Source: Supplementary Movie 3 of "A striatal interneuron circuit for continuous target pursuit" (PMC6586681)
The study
The authors train freely moving mice to follow a sucrose spout that moves from side to side, track head and target in 3D, and record or manipulate neurons of the sensorimotor (dorsolateral) striatum, including parvalbumin-positive fast-spiking interneurons (FSIs).

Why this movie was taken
It is a representative example of the calcium imaging used alongside electrode recordings. A Cre-dependent GCaMP6s virus was injected in the striatum of PV-Cre mice, so the calcium sensor (brighter when calcium rises) is expressed in FSIs. They were imaged through an implanted GRIN lens with a head-mounted UCLA Miniscope. Left: greyscale camera view, with two cells labelled 1 and 2 and a clock above (0.1 to 60.1, no unit printed, presumably seconds; about 0.25 per frame). Right: traces for Neuron 1 (red) and Neuron 2 (green), drawn in full from the start; a vertical black line moves along them, apparently marking the current time. Vertical scale bar 2% ΔF/F; no spatial scale bar. The mouse's behaviour is not shown.

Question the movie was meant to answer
What do calcium signals of individual FSIs look like over time in a behaving mouse?

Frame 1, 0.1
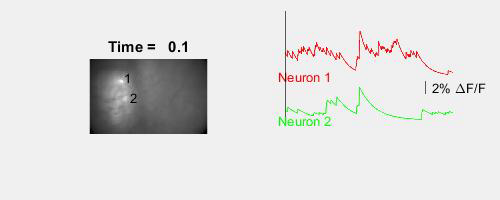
Parvalbumin-positive fast-spiking interneurons are a sparse GABAergic population, known to make up roughly one percent of striatal neurons. Cortical and thalamic axons excite them, and they quickly inhibit nearby spiny projection neurons around the cell body, shaping the striatum's output; gap junctions and shared inputs can make neighbouring FSIs rise together. Each spike opens voltage-gated calcium channels, and GCaMP6s brightens as it binds the entering calcium. FSIs can fire at tens of spikes per second, while the sensor takes around a second or more to decay and parvalbumin itself buffers calcium, so the signal should track changes in firing rather than single spikes. The movie asks whether these cells show individual, time-varying activity in a behaving mouse.

At the start, two FSIs stand out as compact bright spots within a patch of diffuse glow, probably from out-of-focus FSI cell bodies and processes. Neuron 1 looks brighter, but expression level and focal depth also set brightness, so this does not show that it fires more. At the time cursor, Neuron 1 sits mid-range on its jagged trace and Neuron 2 near the low end of its own, so neither is in a large transient. Without the behaviour, these signals cannot yet be tied to movement.

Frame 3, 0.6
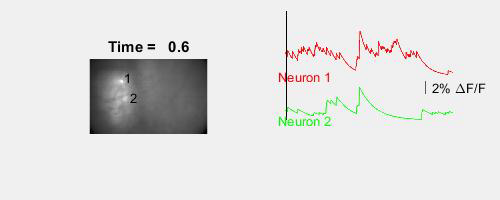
Neither FSI shows a resolvable change in calcium over this half second. Both cell bodies keep about the same brightness against the surrounding glow, and the small differences between frames are no larger than flicker. Neuron 1 is still mid-range on its trace and Neuron 2 near the low end of its own. Both traces have a small step right beside the cursor, well under 1% ΔF/F, too close to say whether it has begun, and a change that small would be hard to see by eye in the camera view.

A steady signal does not mean the cells are silent. FSIs could fire many spikes in half a second, but GCaMP6s decays more slowly than that, and parvalbumin probably blunts brief calcium rises. A constant firing rate would therefore look much like this, as would little firing at all. The interval serves as a short baseline for judging later transients.

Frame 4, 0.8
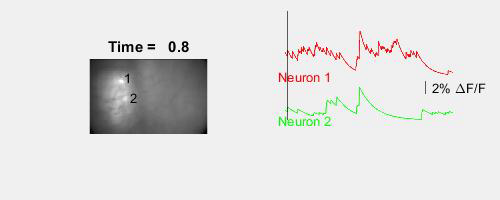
Both FSI traces carry a small upward step at about this moment, but the camera view does not show that it belongs to these two cells. The steps lie at the cursor and are well under 1% ΔF/F. Both cell bodies brighten by roughly a tenth, yet the glow around them brightens by about 12% and distant tissue, where no cells are resolved, by about 15%. Calcium entering one neuron would make that cell stand out more, and neither clearly does.

A shared rise could be biological: many out-of-focus FSI processes might become active together, since these cells share cortical input and some are electrically coupled. In striatal cholinergic interneurons, a diffuse glow of this kind was traced to the axons and dendrites of many cells firing together (PMC6338468). Because the change also reaches distant tissue, a shift in illumination or a small brain or lens movement is at least as likely. Shared background in such recordings is usually larger than the cells' own signals, and what is not removed makes neighbours look falsely correlated (PMC5871355). The matching steps may therefore be a brief shared excitation, leaked background, or both.

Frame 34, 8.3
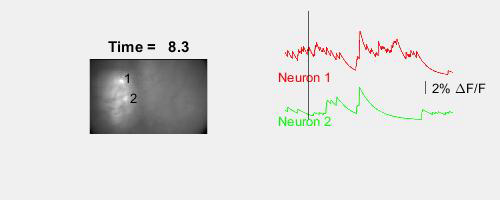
The two FSIs show small calcium rises together, twice, then part ways. Just after 0.8 both traces complete a small step and decay. Near clock 4.5 they step again, Neuron 1 by a little over 1% ΔF/F from a local low and Neuron 2 by about half that. Neuron 1 then adds further small steps of its own and stays in a raised, jagged range, while Neuron 2 sinks to near its lowest level by 8.3. Probably a brief shared input raised firing in both, and repeated spiking kept topping up calcium in Neuron 1 while Neuron 2 slowed and its signal decayed over a few seconds.

The fast steps and slower falls fit spike-driven calcium entry followed by clearance and sensor unbinding, though the extraction method may have smoothed the falls. Glow and distant tissue also brighten by about a tenth near 4.5, so leftover shared background could supply part of the coincidence. By 8.3 Neuron 1 stands out slightly more from its glow than it did near 4, in the direction of its trace; Neuron 2 gains no contrast.

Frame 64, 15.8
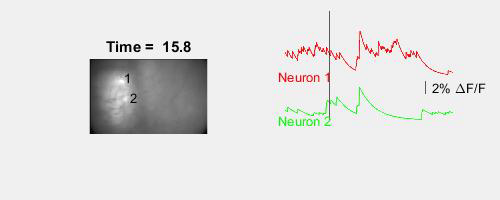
The two FSIs now differ in how much calcium they gain rather than in when they gain it. Neuron 1 dips, climbs by about 2% ΔF/F to a peak near clock 11, then drifts back to mid-range, while Neuron 2 makes only a barely resolvable step and stays near its low baseline. Near 14.8, Neuron 2 jumps by about 2% in under a second, its largest rise so far, and Neuron 1 makes a smaller step of roughly 1% at the same moment. A shared input could have driven a strong burst in Neuron 2 and a weaker one in Neuron 1. Since Neuron 1 steps often, the match could also be chance.

Neuron 1's larger rise near 11 still suggests that each cell has some input of its own. The jump near 14.8 is less secure: the glow and distant tissue brighten by 15 to 20% within the same second, and both cell bodies lose contrast instead of gaining it. Many out-of-focus FSI processes may have joined the burst, or shared background may have leaked into both traces.

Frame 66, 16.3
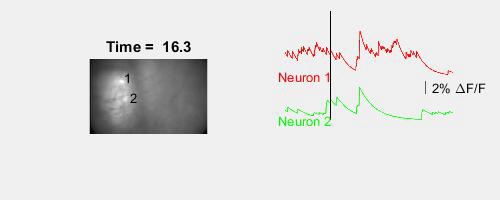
Neuron 2 holds most of the calcium it gained near 14.8, while Neuron 1 stays in its mid-range. About a second and a half after its jump, Neuron 2's trace has slipped by only about half a percent ΔF/F. Further spikes may be replacing calcium as it is cleared, but slow sensor unbinding could do much the same: larger falls elsewhere on the trace last many seconds. The sustained signal therefore does not show that the burst itself is continuing. Both traces have a small upturn right beside the cursor, too close to say whether it has begun.

In the camera view, distant tissue brightens a little further, then loses about a tenth of its brightness in the last quarter second, and the cells and their glow dim with it. GCaMP6s rarely releases calcium that fast, so a small change in light, focus or brain position is likelier than reduced firing in these two neurons. Neither trace falls with it, but a trace constrained to decay slowly could not follow so quick a drop.

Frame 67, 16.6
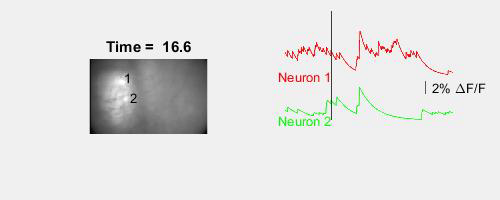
Both FSI traces carry a small upturn at about this moment, roughly half a percent ΔF/F each, which would fit a few extra spikes in both cells. The camera view gives it no cell-specific support. Both cell bodies brighten, but glow rises by about 13% and distant tissue by about 17%, so both neurons stand out less from their surroundings than at 16.3. Calcium entry confined to either cell would do the opposite.

The whole field has now dimmed and brightened again within 0.8 on the clock. GCaMP6s can brighten quickly when many cells fire, but it usually takes around a second or more to dim, so the quick reversal makes a shift in light, focus or brain position likely. These shared swings are far larger than the steps on the traces, so a small unremoved fraction could produce a matching upturn in both cells. Single-cell activity can only be read after background is separated out, and here the separation may be incomplete.

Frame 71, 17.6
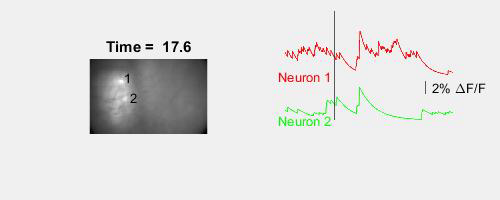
Both FSIs are now probably losing a little calcium between bursts of input. Over this second, each trace slips by less than 1% ΔF/F with no new upward step, and Neuron 2 still sits well above the low baseline it held before its jump near 14.8. Such a shallow fall suggests that calcium clearance and sensor unbinding slightly outpace new entry. Spiking in each cell may have slowed without stopping, although slow sensor decay alone could also keep Neuron 2 raised.

In the camera view, both cell bodies dim by only 5 to 6%, while the glow and distant tissue lose more than a tenth, so both cells stand out better from their surroundings. Their clearer outlines therefore reflect a fainter background, not fresh calcium. The background falls over about a second here, slowly enough that declining activity in out-of-focus FSI processes could contribute alongside a change in light or focus.

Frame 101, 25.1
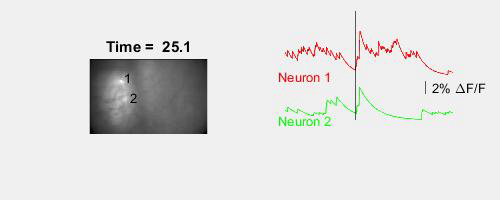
Both FSIs probably receive one more brief burst of input, then fall into a shared lull. Near clock 18.5, Neuron 2 steps up by roughly 1% ΔF/F and Neuron 1 by slightly less at the same moment, with another small step in Neuron 1 about a second later. Both traces then slide without further clear steps for more than five seconds, each losing more than 2%. Neuron 1's jagged steps stop and it reaches its lowest level so far, while Neuron 2 returns close to its earlier baseline. Loss of new steps in both cells suggests that excitatory drive weakened in both.

The whole field also brightens by about a tenth near 18.5, then drops by more than a tenth in a quarter second near 19.4, too fast for GCaMP6s. The paired step may therefore include leaked background. The falls outlast the usual GCaMP6s decay. Sparse residual spiking, or calcium slowly released from parvalbumin, could stretch them, but their smoothness suggests that a fitted decay also contributes. Smooth decline therefore does not prove silence. By 25.1 both cell bodies are duller, as is the tissue around them. The cursor now sits at the foot of a sharp upturn in both traces, so the lull is ending.

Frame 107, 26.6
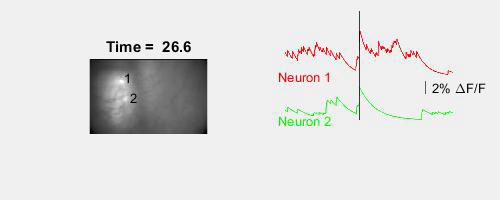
Both FSIs are probably driven by a strong shared burst of excitation, which ends the lull with the largest calcium rise in either cell so far. In about 1.5 on the clock, Neuron 1 gains roughly 6% ΔF/F and Neuron 2 roughly 4%. Each climbs in two stages, a smaller early step near 25.5 and then a larger one at the cursor. The matching stages suggest two closely spaced volleys of common cortical or thalamic input, with the second adding calcium before the first had cleared. Gap junctions could help align the cells, although striatal FSIs are reported to fire mostly asynchronously during behaviour (PMC3827583).

The first stage has the better support in the camera view. From 25.1 to about 26.3, Neuron 1's cell body brightens by about 8% and its glow by about 4%, while distant tissue does not change; Neuron 2 brightens only about as much as its glow. Nearby out-of-focus FSIs may therefore have joined in. Background leaking into both traces could still exaggerate the synchrony. Such joint firing would be expected to strengthen inhibition of nearby projection neurons, which this movie does not show.

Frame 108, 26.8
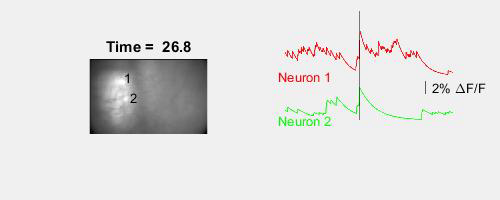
Both FSIs are at or near the top of their shared calcium rise. The larger second stage lies under the cursor, so the traces cannot say how much of it falls within this quarter second.

The camera view shows a jump of the whole field at the same moment: distant tissue brightens by about 17% and the glow by about 14%, but the two cell bodies by only 7 to 8%. Both cells therefore stand out less, Neuron 1 most obviously, perhaps partly because its brightest part is near the top of the display range. Fresh calcium confined to these two cells would not light distant tissue. Either many FSI processes across the field were excited together, or light, focus or brain position shifted. If the mouse moved at this moment, movement could have both excited the FSIs and disturbed the image. The second stage of the synchronous peak is therefore less secure than the first, and the unseen behaviour would be needed to judge it.

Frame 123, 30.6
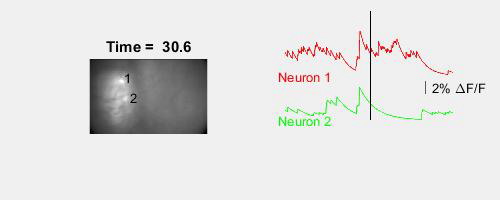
The shared burst has ended in both FSIs, and calcium clearance now outpaces entry. Neuron 1 loses roughly 3% ΔF/F, most of it by about clock 29. Small upward steps then reappear and its fall levels off near its earlier mid-range, so weak, repeated spiking has probably resumed. Neuron 2 drops nearly as far but smoothly, with no resolvable new steps, and is still falling at 30.6. The two cells therefore share the burst but not its aftermath, again suggesting partly separate inputs.

Neuron 2 takes nearly four on the clock to lose about half its height, slower than GCaMP6s unbinding usually allows. Fading spiking, calcium returning from parvalbumin, or the fitted decay could stretch it. The glow and distant tissue also fade, gradually over two to three seconds and without a sudden reversal. That pace suits calcium clearing from many out-of-focus FSI processes better than a brief movement jolt, so the burst may have recruited more FSIs than these two, though a lasting shift in focus could look similar. Both cells stand out better as the background falls, so the camera view does not isolate their own decay.

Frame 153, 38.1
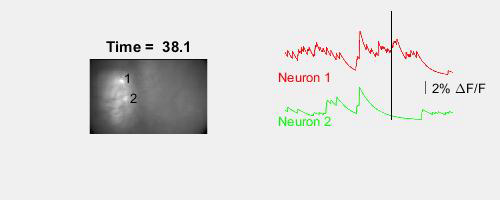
Neuron 1 is excited again on its own, while Neuron 2 gets no resolvable new drive and its calcium keeps running down. Neuron 1 sags slightly, then jumps by roughly 2% ΔF/F near clock 33.5, probably from a short burst of spikes. It loses about half of that within a second or two and holds a jagged plateau to 38.1, so repeated spiking probably keeps topping up its calcium. Neuron 2 shows no step at any point and returns to about its pre-burst baseline. Its input after the shared burst is therefore probably weaker or different from its neighbour's.

Neuron 2's fall keeps halving about every four on the clock, close to a single exponential. That makes fading spiking, suggested in the last note, less likely than clearance without detectable new entry, drawn with a fitted decay. Low, steady firing could still go undetected. In the camera view, the glow brightens only slightly at Neuron 1's jump and distant tissue hardly at all, so shared background explains this rise less well than the earlier paired ones. Neuron 1's cell body stands out a little more from its glow through the plateau, while Neuron 2's barely changes.

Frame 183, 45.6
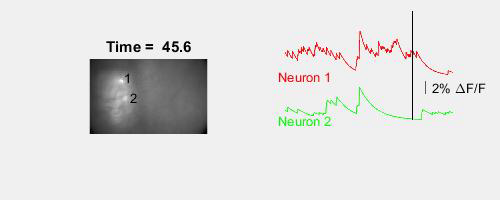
Neuron 1 builds up one more calcium rise on its own, while Neuron 2 still shows no detectable new entry. From 38.1, Neuron 1 climbs in small steps by roughly 2% ΔF/F to a peak near clock 40, as if repeated short bursts of spikes added calcium faster than it could be cleared. It then loses nearly 3% by about 43, at much the same pace as after the shared burst, so its drive probably all but paused. Small upward steps follow and hold it near mid-range, suggesting that weak spiking has resumed.

Neuron 2 creeps down by about half a percent and flattens at its lowest level so far, slightly below its early baseline. Sparse spiking may therefore have held up that baseline, although slow drift or bleaching could also lower it. Such a flat floor fits little firing, not necessarily none. The glow and distant tissue fade by about a tenth to 41 while Neuron 1 keeps rising to 40, so its rise is not leaked brightening. Its cell body stands out most sharply around then, but it stays sharp to nearly 42, after its trace has fallen, so the fainter background explains much of that contrast. The field then brightens again by 43 without any step in Neuron 2.

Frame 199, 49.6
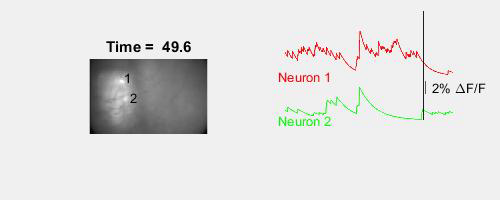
The two FSIs now swap roles: Neuron 1 loses its drive while Neuron 2 is probably excited again. Neuron 1 makes one last small step near clock 47, then slides smoothly by well over 1% ΔF/F by 49.6, so the repeated spiking that held its plateau has probably slowed sharply. Neuron 2 stays on its flat floor until about 48.8, then jumps by roughly 1.5% in under a second, probably from a short burst of spikes.

FSIs are known to inhibit one another, but Neuron 1's fall begins nearly two seconds before the jump, so Neuron 2's burst did not start it. Separate changes in excitatory input are likelier. Neuron 2's return to about its early level supports the idea that sparse spiking, rather than drift, set that earlier baseline.

Neuron 2's jump is not secure as a single-cell event, because the glow and distant tissue brighten by about 15% within the same second and neither cell body gains contrast. Leaked background could supply some or all of it. Yet Neuron 1's trace keeps falling through that brightening, and Neuron 2 ignored a similar but slower one near 43, so simple leakage is not a complete account.

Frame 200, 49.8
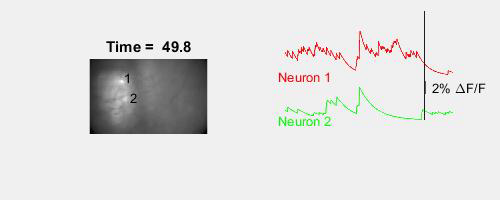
Neither FSI shows a resolvable new calcium event in this quarter second. Neuron 1's trace continues its smooth slide, as expected if calcium clearance is still outpacing entry, while Neuron 2 stays close to the level it reached in its recent jump. That persistence fits slow sensor unbinding after a short burst, with or without a few further spikes.

In the camera view, both cell bodies, their glow and the distant tissue all dim together, by roughly 7 to 13%. Neuron 2 dims no more than its glow, so nothing points to a loss of its own calcium. A fall this quick is faster than GCaMP6s usually allows, so a small change in light, focus or brain position is likelier. It casts some doubt on Neuron 2's jump, because the brightening that came with it has now largely reversed within about a second. Neuron 2's trace does not drop in turn, but that is weak evidence for real calcium, since a fitted slow decay could not follow so fast a fall.

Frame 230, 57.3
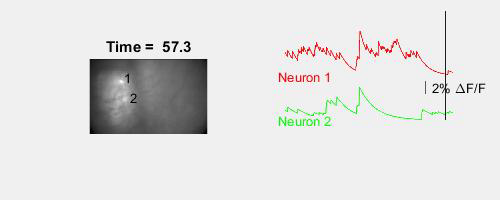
Neuron 1 goes without detectable new drive for this whole interval, while Neuron 2 settles into weak, repeated activity. Neuron 1 loses a further 1.5% ΔF/F or so in a smooth, slowing slide and flattens at its lowest level in the movie, below the lull near 25. Its long-held mid-range was therefore probably maintained by repeated spiking, much as Neuron 2's baseline was. Bleaching could lower this floor slightly, but Neuron 1 may simply be firing little.

Neuron 2 loses nearly half of its jump by around 52, then small steps hold it near its early level, roughly 1% above its recent floor. Low, intermittent spiking probably resumed after the burst. The field brightens again by about a tenth near 50.6 without a new step in either trace, so such swings do not always reach the traces. Neuron 2 might help keep Neuron 1 quiet through inhibition, but Neuron 1's fall does not steepen when Neuron 2 becomes active, so separate excitatory inputs still explain this better.

Neuron 1's cell body is still a bright spot, but it stands out clearly less from its glow than around 40, in line with its trace. Some of the texture in the glow changes in much the same way, so a slow tissue shift may share in this.

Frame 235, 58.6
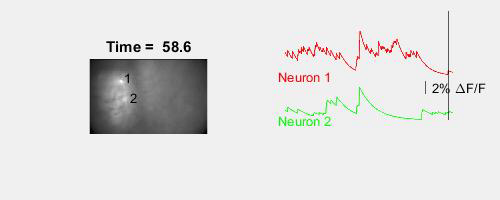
Neuron 1 is probably just starting to receive drive again after about ten on the clock without a detectable new step. Its trace runs along its floor, then turns up by roughly half a percent ΔF/F right at the cursor, near 58.3 to 58.6, so the line hides the exact onset. A rise this small fits a few spikes or a brief burst, far weaker than the shared burst near 26. It shows that the sensor can still report new calcium in this cell, so the floor probably reflected low firing rather than lost signal.

Neuron 2 stays near its early level with only small ripples and no comparable step, so this restart looks like Neuron 1's own input. Weak, intermittent spiking in Neuron 2 evidently does not prevent it. Both cell bodies remain distinct, but their brightness changes are no larger than the background swings, so the camera view cannot confirm the step.

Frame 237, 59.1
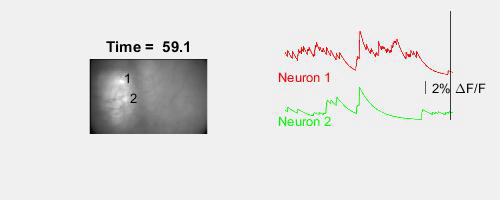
Neuron 1's restart is a single small calcium step, and no resolvable further entry builds on it. With the cursor now past the onset, the rise can be placed near clock 58.3 to 58.6. It is steep and only about half a percent ΔF/F, and the trace has since begun to sag slightly. A few spikes or one brief burst, followed by clearance, would explain this better than a return to the repeated firing that once held Neuron 1 at mid-range. Neuron 2 stays near its early level with only small ripples, so its weak, intermittent spiking probably continues.

The step is hard to separate from a change in the whole field. Between 58.6 and 59.1, distant tissue brightens by nearly a quarter and the glow by almost a fifth, while the cell bodies gain less and Neuron 1 blurs into its surroundings. This begins within a fraction of a second of Neuron 1's step, so leaked background may have contributed to so small a rise. Neuron 2's trace shows no comparable step, and a change in light, focus or out-of-focus signal is likelier than fresh calcium in both FSIs.

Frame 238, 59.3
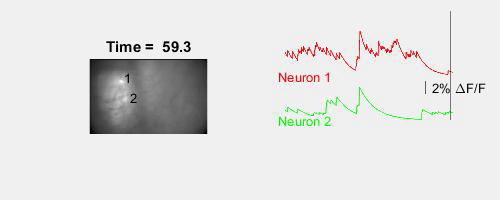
Neither FSI shows a resolvable calcium event in this quarter second. Neuron 1's trace stays just below the top of its small step, so the few spikes or brief burst that may have caused it have not been followed by detectable stronger drive. Neuron 2 remains near its early level, consistent with continued weak, intermittent spiking, although a trace this flat cannot distinguish that from slow sensor decay.

The glow around both cells dims by about 12% and the distant tissue by about 16%, leaving Neuron 1 as a compact bright spot again and Neuron 2 fainter but still visible. This reverses the brightening at 59.1 faster than GCaMP6s usually releases calcium, so a change in light, focus or brain position now looks likelier than the out-of-focus calcium signal left open in the last note. Neuron 1's sharper outline therefore probably reflects lower background rather than new calcium entry. Neither trace falls with the swing, but a fitted slow decay would hide so quick a drop, so this does not show that the traces are free of background.

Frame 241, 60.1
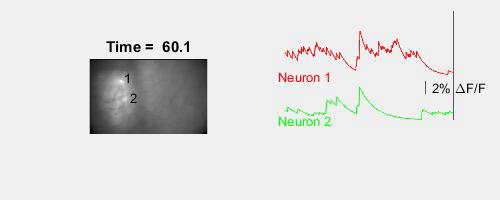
Both FSIs end the movie at low calcium, with no resolvable new transient in these last 0.8 on the clock. Neuron 1 sags slightly from its last small step, as clearance would produce if the few spikes behind it were not followed by more. Neuron 2 stays near its early level with only small ripples, so weak, intermittent firing remains likely but unproven. Both cell bodies stay distinct, and their glow hardly changes.

Over the whole minute, the two neighbours share their largest rise, near 26, and until then nearly every rise in Neuron 2 comes with a step in Neuron 1, often an unequal one. Afterwards each rises or falls alone. Partly shared excitatory input, added to inputs of each cell's own, would explain this better than tight coupling. Most of Neuron 2's rises also come with brightening of the whole field, so wider FSI activity, movement or leaked background could account for part of the sharing. Two cells cannot settle it, and without the mouse's behaviour none of these events can be assigned to movement.

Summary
Parvalbumin-positive FSIs are known to turn cortical and thalamic excitation into fast inhibition of striatal projection neurons. Their spikes admit calcium, which GCaMP6s reports slowly, so these traces follow changes in firing rather than single spikes. Early on, Neuron 1 carries a jagged mid-range signal, probably from repeated spiking, while Neuron 2 stays low until it jumps by about 2% ΔF/F near 14.8, together with a smaller step in Neuron 1. Both slide into a lull by about 25, then rise together by roughly 6% and 4% to a peak near 26.7, probably through shared excitation. Afterwards they diverge: Neuron 1 shows further rises near 33.5 and 40, while Neuron 2 decays smoothly to a floor by about 45. From about 47 Neuron 1 declines in turn, and Neuron 2 jumps near 48.8, then holds near its early level. Neuron 1 makes one small step near 58.5, and both cells end low. Partly shared input, added to each cell's own, would explain this pattern, but most of Neuron 2's rises coincide with brightening of the whole field, so part of the sharing may not belong to these cells.

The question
The movie answers the question partly. In two FSIs, calcium rises in abrupt steps within about a second or two and falls over several seconds, with stretches of jagged plateau and smooth decline. Until the shared burst (25.1 to 26.8), Neuron 2's rises nearly all come with a step in Neuron 1; afterwards the cells act separately, Neuron 1 alone from 30.6 to 45.6 and in opposite directions around 49.6. The traces supply most of this evidence. The camera view supports the first stage of the burst, when Neuron 1 brightens more than its glow and distant tissue does not change. Elsewhere, field-wide swings of 10 to 25% (as at 16.6, 26.8, 49.6 and 59.1) dwarf the cells' own changes, and Neuron 2 never clearly gains contrast when its trace rises. Spike rates, any link to movement, and how typical these two cells are remain unknown.

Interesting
1. Seven of Neuron 2's nine clear rises come within about half a second of the whole field brightening. This could be many FSI processes firing together, as shown for the glow of striatal cholinergic interneurons (PMC6338468), or movement, or leaked background, which makes neighbouring cells look falsely correlated (PMC5871355). The coincidence itself is well supported; its cause is not. Some swings reverse too fast for GCaMP6s, whereas the one after 26.8 fades slowly, as calcium would, and those near 43 and 50.6 leave Neuron 2 unmoved. Recording many FSIs alongside head tracking, with a calcium-insensitive reference signal, would separate these.

2. Neuron 1 falls while Neuron 2 becomes active near 49, which could reflect separate inputs or mutual inhibition. Separate inputs are likelier, since Neuron 1's fall begins first and does not steepen, but confidence is moderate to low because Neuron 2's jump comes with field-wide brightening. Paired recordings, or activating one FSI while recording its neighbour, would test this.

3. Neuron 2's signal takes about four on the clock to halve after the shared burst, slower than GCaMP6s usually decays. Parvalbumin releasing calcium could prolong it, but confidence is low because a fitted decay is at least as likely. Comparing raw with fitted traces, then imaging during known spike trains with and without parvalbumin, would separate these explanations.

